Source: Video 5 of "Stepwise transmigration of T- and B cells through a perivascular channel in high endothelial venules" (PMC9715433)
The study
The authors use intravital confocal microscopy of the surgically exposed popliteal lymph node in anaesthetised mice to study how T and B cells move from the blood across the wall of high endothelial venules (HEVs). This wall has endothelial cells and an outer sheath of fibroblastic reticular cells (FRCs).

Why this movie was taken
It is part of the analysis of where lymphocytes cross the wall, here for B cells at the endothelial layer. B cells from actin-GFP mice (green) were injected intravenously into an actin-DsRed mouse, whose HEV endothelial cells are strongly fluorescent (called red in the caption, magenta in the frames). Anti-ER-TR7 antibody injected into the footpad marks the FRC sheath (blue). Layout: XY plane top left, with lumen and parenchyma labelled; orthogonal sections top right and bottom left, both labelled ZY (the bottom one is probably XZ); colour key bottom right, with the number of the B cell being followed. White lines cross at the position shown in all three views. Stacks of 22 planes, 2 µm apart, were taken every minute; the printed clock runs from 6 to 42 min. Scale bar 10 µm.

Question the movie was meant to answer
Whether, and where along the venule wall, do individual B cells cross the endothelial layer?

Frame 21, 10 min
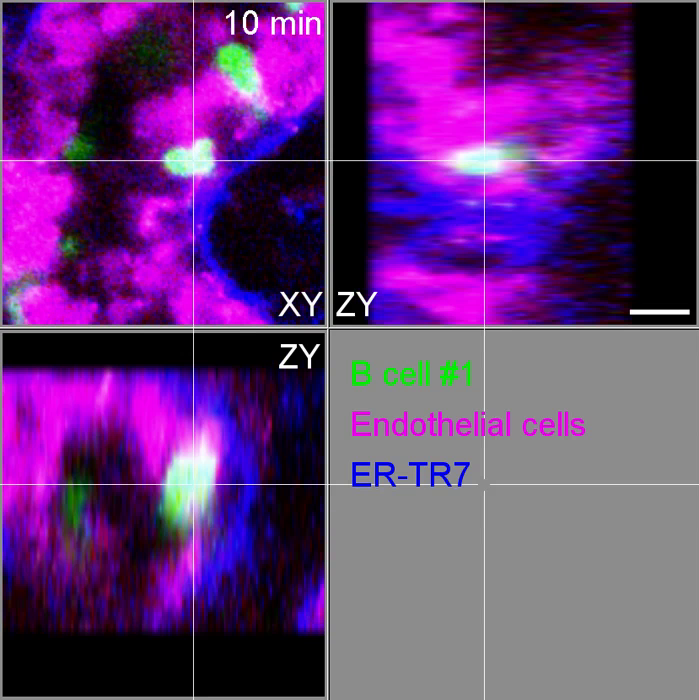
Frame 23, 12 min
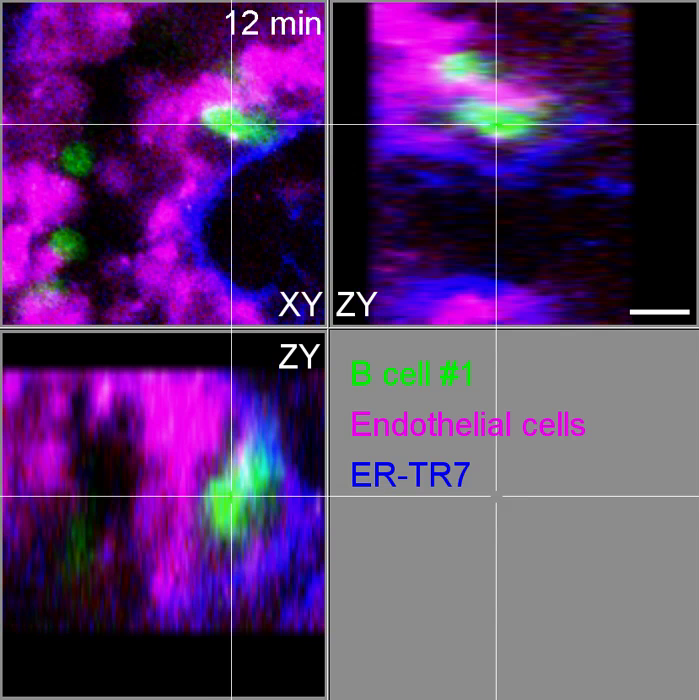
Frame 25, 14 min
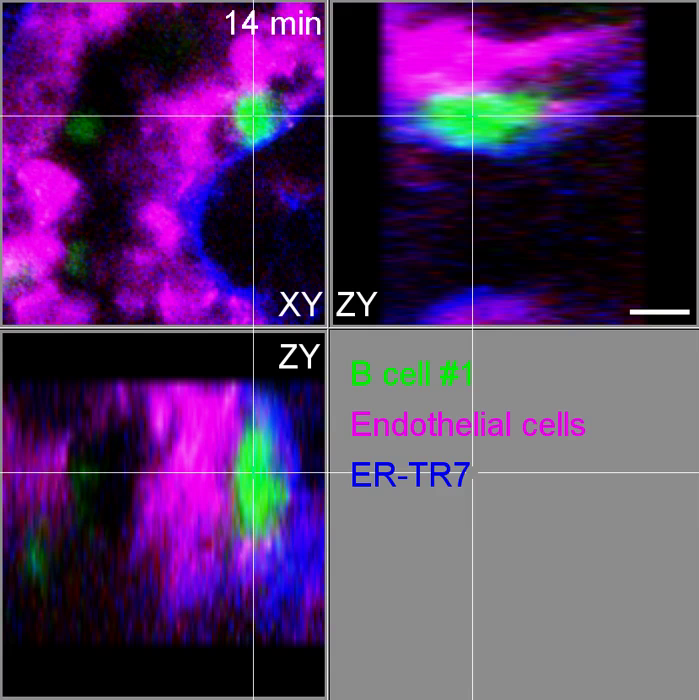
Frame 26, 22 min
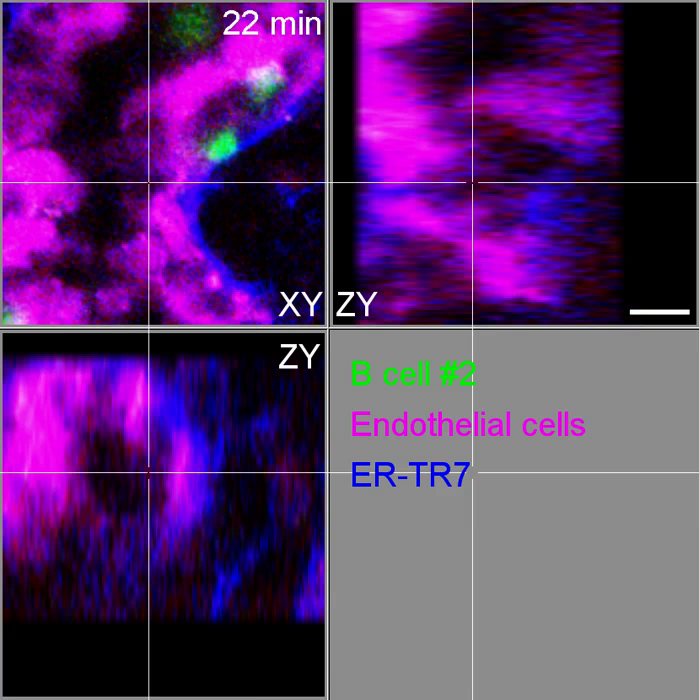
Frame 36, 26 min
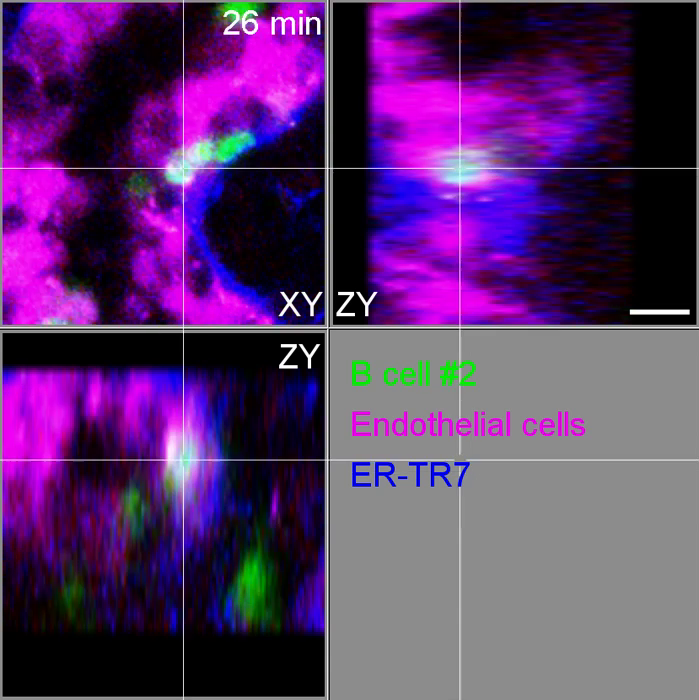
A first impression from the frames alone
After entering, all three followed B cells travel the same way along the wall. Seen: after entry, #1 (9-14 min), #2 (25-28 min) and #3 (38-42 min) each shift roughly 10-20 µm along the same arm of the wall, and none goes around the sheath bend the other way. Other GFP-positive B cells already lie along that arm at 22-28 and 38-41 min. Inference: the subendothelial space may have a preferred direction, set by an open pocket, a chemokine or adhesive track, or a sheath exit displaced from the endothelial entry. The unit of reuse would then be a route, not only an entry point. Three selected cells in one vessel and some drift limit this.

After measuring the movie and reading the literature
Three B cells turn to the same side
After slipping through the same spot in one lymph-node blood-vessel wall, three of three followed B cells moved about 12-20 µm to the same side in the image plane, but only two of three agreed in depth, so this does not show that they share a fixed route.

The tests that would settle a shared route could not be run: all entering cells tracked in drift-corrected 3D, their exits mapped, and several entry sites compared. The movie shows selected planes, and no calls remain.

Lymphocytes leaving a high endothelial venule cross the endothelium, crawl in a narrow channel beneath it, then cross the fibroblastic sheath. The first reader noted that three B cells using one entry all turned the same way.

In the image plane this is real for 3 of 3 followed cells. After alignment to the sheath they moved about 20, 13 and 12.5 µm, heading 34-43 degrees, while drift was at most 2.7 µm per axis. B-cell signal beside the sheath lay on the upper side of the entry and not on the measured lower side in 25 displayed time points. B cells were already on that arm at 22-25 min, before #2 entered.

In depth only 2 of 3 agree. #1 and #3 end shallower and #2 deeper, so #2 differs from the others by 44-50 degrees in display coordinates, or about 65 degrees from the stack edge (hand calculation). Z drift is not corrected. #1 touches another B cell from 12 min, so its last positions are uncertain, although its first 12 µm are not. #2 may not yet be in the channel. Another B cell lies in the lower-arm endothelium at 39-41 min, with unknown fate. With two equal arms, three equal choices happen by chance one time in four.

In the T-cell entry movie, 1 of 3 cells ends to the left and 2 of 3 to the right. This is weak evidence against a general rule, because drift was not corrected and the cells may have left the channel. In the Kaede movie, cells could not be followed after entry.

A local bias from wall shape is slightly the best explanation. The upper arm has a DsRed-poor region inside the sheath, but it starts about 6 µm from the entry; next to the entry, DsRed is as high as on the lower arm. Cells may also create this gap. Cause is untested, and none of the three is seen crossing the sheath.

The source prints these cells in Fig 3C but claims only a shared entry. It maps entry and exit sites and pools T-cell channel paths. The nearest known work, PMC6456621, describes entry-to-exit routes for neutrophils. What is left is a small observation: three B cells, one site, one side in the plane.

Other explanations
1. Chance plus selection, about 38%. With two equal arms, three equal choices occur 1 time in 4; authors chose the cells and planes. Supported by only 2 of 3 agreeing in depth and, weakly, by the split in V3. Against: the empty lower-arm band, although planes were selected.
2. A displaced sheath exit or a chemokine/adhesive cue, about 20%. For: Fig 3E shows entry and exit hot spots often apart, and neutrophils use such entry-to-exit routes. Against: 0 of 3 cells is seen leaving through the sheath here, and no cue was imaged. Untested.
3. Drift or plane shifts, about 2% for the in-plane movement: at most 16 px per axis against 74-119 px. Not excluded for depth.

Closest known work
PMC6456621 (opened), nearest idea: neutrophils in inflamed vessels take a preferred route from entry hotspot I to exit hotspot II, with crawling set by the distance between them; it also allows more than one route. Left as new: the same in-plane side taken by 3 B cells after one shared entry in a resting high endothelial venule, without an observed exit.
PMC9715433 (source, opened): same cells; entry and exit hot spots and channel crawling, but no comparison of direction after a shared entry.
PMC9672103 (opened): neutrophils under the endothelium move directionally toward mast cells and form exit hotspots; differs in cell, tissue and cue.
PMC7237890 (abstract only): unidirectional T-cell migration along perivascular stroma in spleen. PMC8167051 and PMC5810271 (abstracts only): endothelial focal adhesions affect crawling under the endothelium.

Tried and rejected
Drift as the cause of the in-plane shift: rejected. Held frames: 25 distinct time points. V6 as the same vessel, to find exits: outline and cell positions did not match by eye, not tested numerically. V7 as a many-cell test: cells reuse one gap but could not be followed afterwards. Depth relative to the stack top from the lower panel: withdrawn. A pocket directly beside the entry: withdrawn. Not run because no calls remain: V1 tracks, V3 drift correction, tracking of every B cell.

